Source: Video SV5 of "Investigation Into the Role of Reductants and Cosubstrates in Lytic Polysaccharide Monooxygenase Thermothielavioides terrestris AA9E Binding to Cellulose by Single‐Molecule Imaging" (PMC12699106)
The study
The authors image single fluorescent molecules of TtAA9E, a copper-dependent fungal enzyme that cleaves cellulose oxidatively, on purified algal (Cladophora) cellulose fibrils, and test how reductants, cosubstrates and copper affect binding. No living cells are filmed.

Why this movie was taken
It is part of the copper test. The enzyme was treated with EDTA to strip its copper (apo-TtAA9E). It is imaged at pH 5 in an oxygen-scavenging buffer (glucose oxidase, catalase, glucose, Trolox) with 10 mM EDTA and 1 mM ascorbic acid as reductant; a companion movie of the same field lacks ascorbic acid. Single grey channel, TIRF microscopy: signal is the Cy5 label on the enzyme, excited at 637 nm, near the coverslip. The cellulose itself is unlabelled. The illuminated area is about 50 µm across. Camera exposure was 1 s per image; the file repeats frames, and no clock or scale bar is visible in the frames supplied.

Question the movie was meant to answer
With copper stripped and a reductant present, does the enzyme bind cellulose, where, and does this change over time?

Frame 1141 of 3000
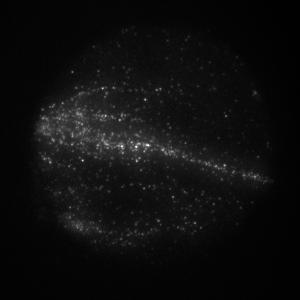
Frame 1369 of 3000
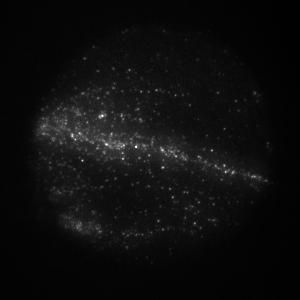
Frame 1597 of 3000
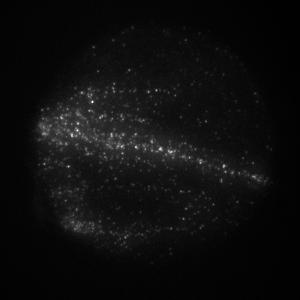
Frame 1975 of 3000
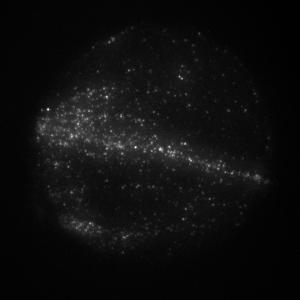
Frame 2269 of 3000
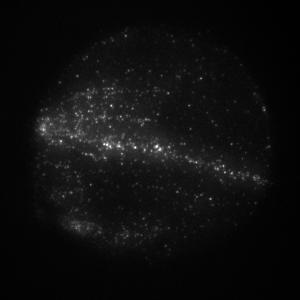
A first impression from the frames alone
Two very long-occupied sites of copper-stripped enzyme, both following the slow drift of the sample. Seen: the site in the bundle's middle is present in every supplied sheet from frame 1141 to 2995. The notes and summary treat it as a single case. A second site, where the bundle narrows, is bright at the same place from about 1455 to at least 2567, and looks broader than a single point. The first site appears to shift slowly in one direction, by a few tenths of a micrometre (my estimate). Other fixed points shift the same way, so it is attached to the sample and is not a camera defect. Inference: most points turn over within tens to hundreds of frames, so these sites may be a separate class: an unusually tight pocket or defect, a recurrently refilled site, an enzyme aggregate, or an enzyme that kept its copper despite EDTA. The last would matter directly for the copper test. Established: Cy5 in oxygen scavenger can survive minutes, so one molecule is possible.

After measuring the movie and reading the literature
Bright long-lasting enzyme spots are the known tail
One bright spot of a largely copper-stripped fungal enzyme stays on a cellulose bundle for probably half an hour, but eight other tracked spots in the movie last as long, the authors already report a small long-bound fraction, and the supposed twin spot is several molecules coming and going.

TtAA9E is a copper enzyme that lands on cellulose, stays a while and leaves. In this movie most copper had been stripped, yet many molecules still bind after ascorbic acid. The first reader picked two bright spots on the main bundle and asked whether they are special. One of the two holds up as a single stable position. Nothing in the film can test copper content or binding strength.

The first spot brightens sharply between frames 1131 and 1136 and is still lit at the end. It is as narrow as a single molecule and follows the sample's drift, apart from half a pixel in one measurement. It is probably not just one molecule. A dim emitter was at the same position before the step, and when the bright part blinks off, a similar dim signal remains. I infer one dominant long-bound enzyme over a dimmer one. Saturation of the display prevents a proper count.

The second spot is not one long stay. Its light rises in steps, its centre moves nearly two pixels, it is broad while bright, and it fades in steps. That is several molecules too close to resolve.

I found no repeated frames among those kept. Two sister files hold exactly the paper's number of one-second frames, and the group's earlier study used 40-50 minute stacks. So the first spot probably stayed at least 31 minutes. A Cy5 decay time of 1101 s allows that for a lucky dye.

A single exponential fails for the dwell times and two are not enough, so a long-bound class exists. With three, 5.3 events of at least 1860 s are expected and nine of 6288 were seen, a mild excess that merged tracks could cause; for 1000 s, 42 are expected and 31 seen. The companion movie gives 7.2 expected and eight seen. These spots therefore belong to a population. The first stands out mainly by brightness.

The paper already reports three exponentials, with 1-2% of molecules bound too long to measure. Its Fig. 3B, the average of this movie, shows the first spot as its brightest point, without comment. The nearest earlier paper, on Cel7A in the same assay, describes an effectively immobilised fraction. What is left is two unremarked examples.

One loose end: long tracks in the two movies of this field coincide more than along-bundle shifts predict, but a stricter dark-gap test within this movie is close to chance, and neither named spot has a long counterpart in the companion. Overall this is an ordinary result.

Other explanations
1. Enzyme aggregate or double-labelled enzyme at site 1. For: brightness, second dim component, small rise after 2551. Against: about two thirds of the light blinks together; width is single-spot. 15%. At site 2 the emitters arrive in steps over hundreds of frames, so it is not one pre-formed aggregate.
2. Recurrently refilled special pocket. For: site 1 was occupied earlier by emitters 0.4 and 0.7-0.9 px away; long tracks in SV4 and SV5 coincide 33 times against a shifted null of 3.9 (max 11), and 10 against 2.6 (max 9) when separated in time. Against: with a truly dark gap required, recurrence inside SV5 is 59 against a null of 31-56; neither named site has a long SV4 counterpart within 3.9 px. Earlier neighbours are expected in a crowded bundle. 15%.
3. Enzyme that kept its copper. The authors assign most binding in this movie to about 5% residual holoenzyme, so this would apply to ordinary spots too. Not testable here, and it does not single out these sites.
4. Camera or compression artefact. Rejected: moves with the sample, brightens and blinks. Under 1%.

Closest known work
PMC12699106 (source, opened): same movie; site 1 is visible in Fig. 3B and the long-bound 1-2% class is stated. Left over: individual site traces and a number for the long component.
PMC6969433 (Mudinoor 2020, passages opened): same assay, 40-50 min at 1 fps; 15-20% of intact Cel7A and 6-7% of its core bound beyond 200 s or effectively immobilised, limited by Cy5 bleaching. Differs in the enzyme.
PMC5638905 (Eibinger 2017, passages opened): single LPMOs immobile on cellulose for several minutes, mean about 1 min by AFM. Different LPMO, no half-hour tail in the passages read.
PMC5798298 (Kracher, passages opened): apo-LPMO showed no ascorbate-enhanced binding; no single molecules in the passages read.

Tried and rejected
Six-fold frame repetition: no duplicate kept frames. Calibrating time by autocorrelation: not decisive. Step counting at site 1: blocked by display saturation. Site 1 as a strictly single emitter: weakened by 74 units left in dips and 62 before the step. Recurrence looked strong with loose criteria (392 of 1237 against a null of 105) but nearly vanished with a dark gap. Expected tail of 12 events ignored the end of the movie; corrected to 5.3. Physical scale: the 31.8 µm figure field and ~50 µm disc disagree, so sizes stay in pixels.

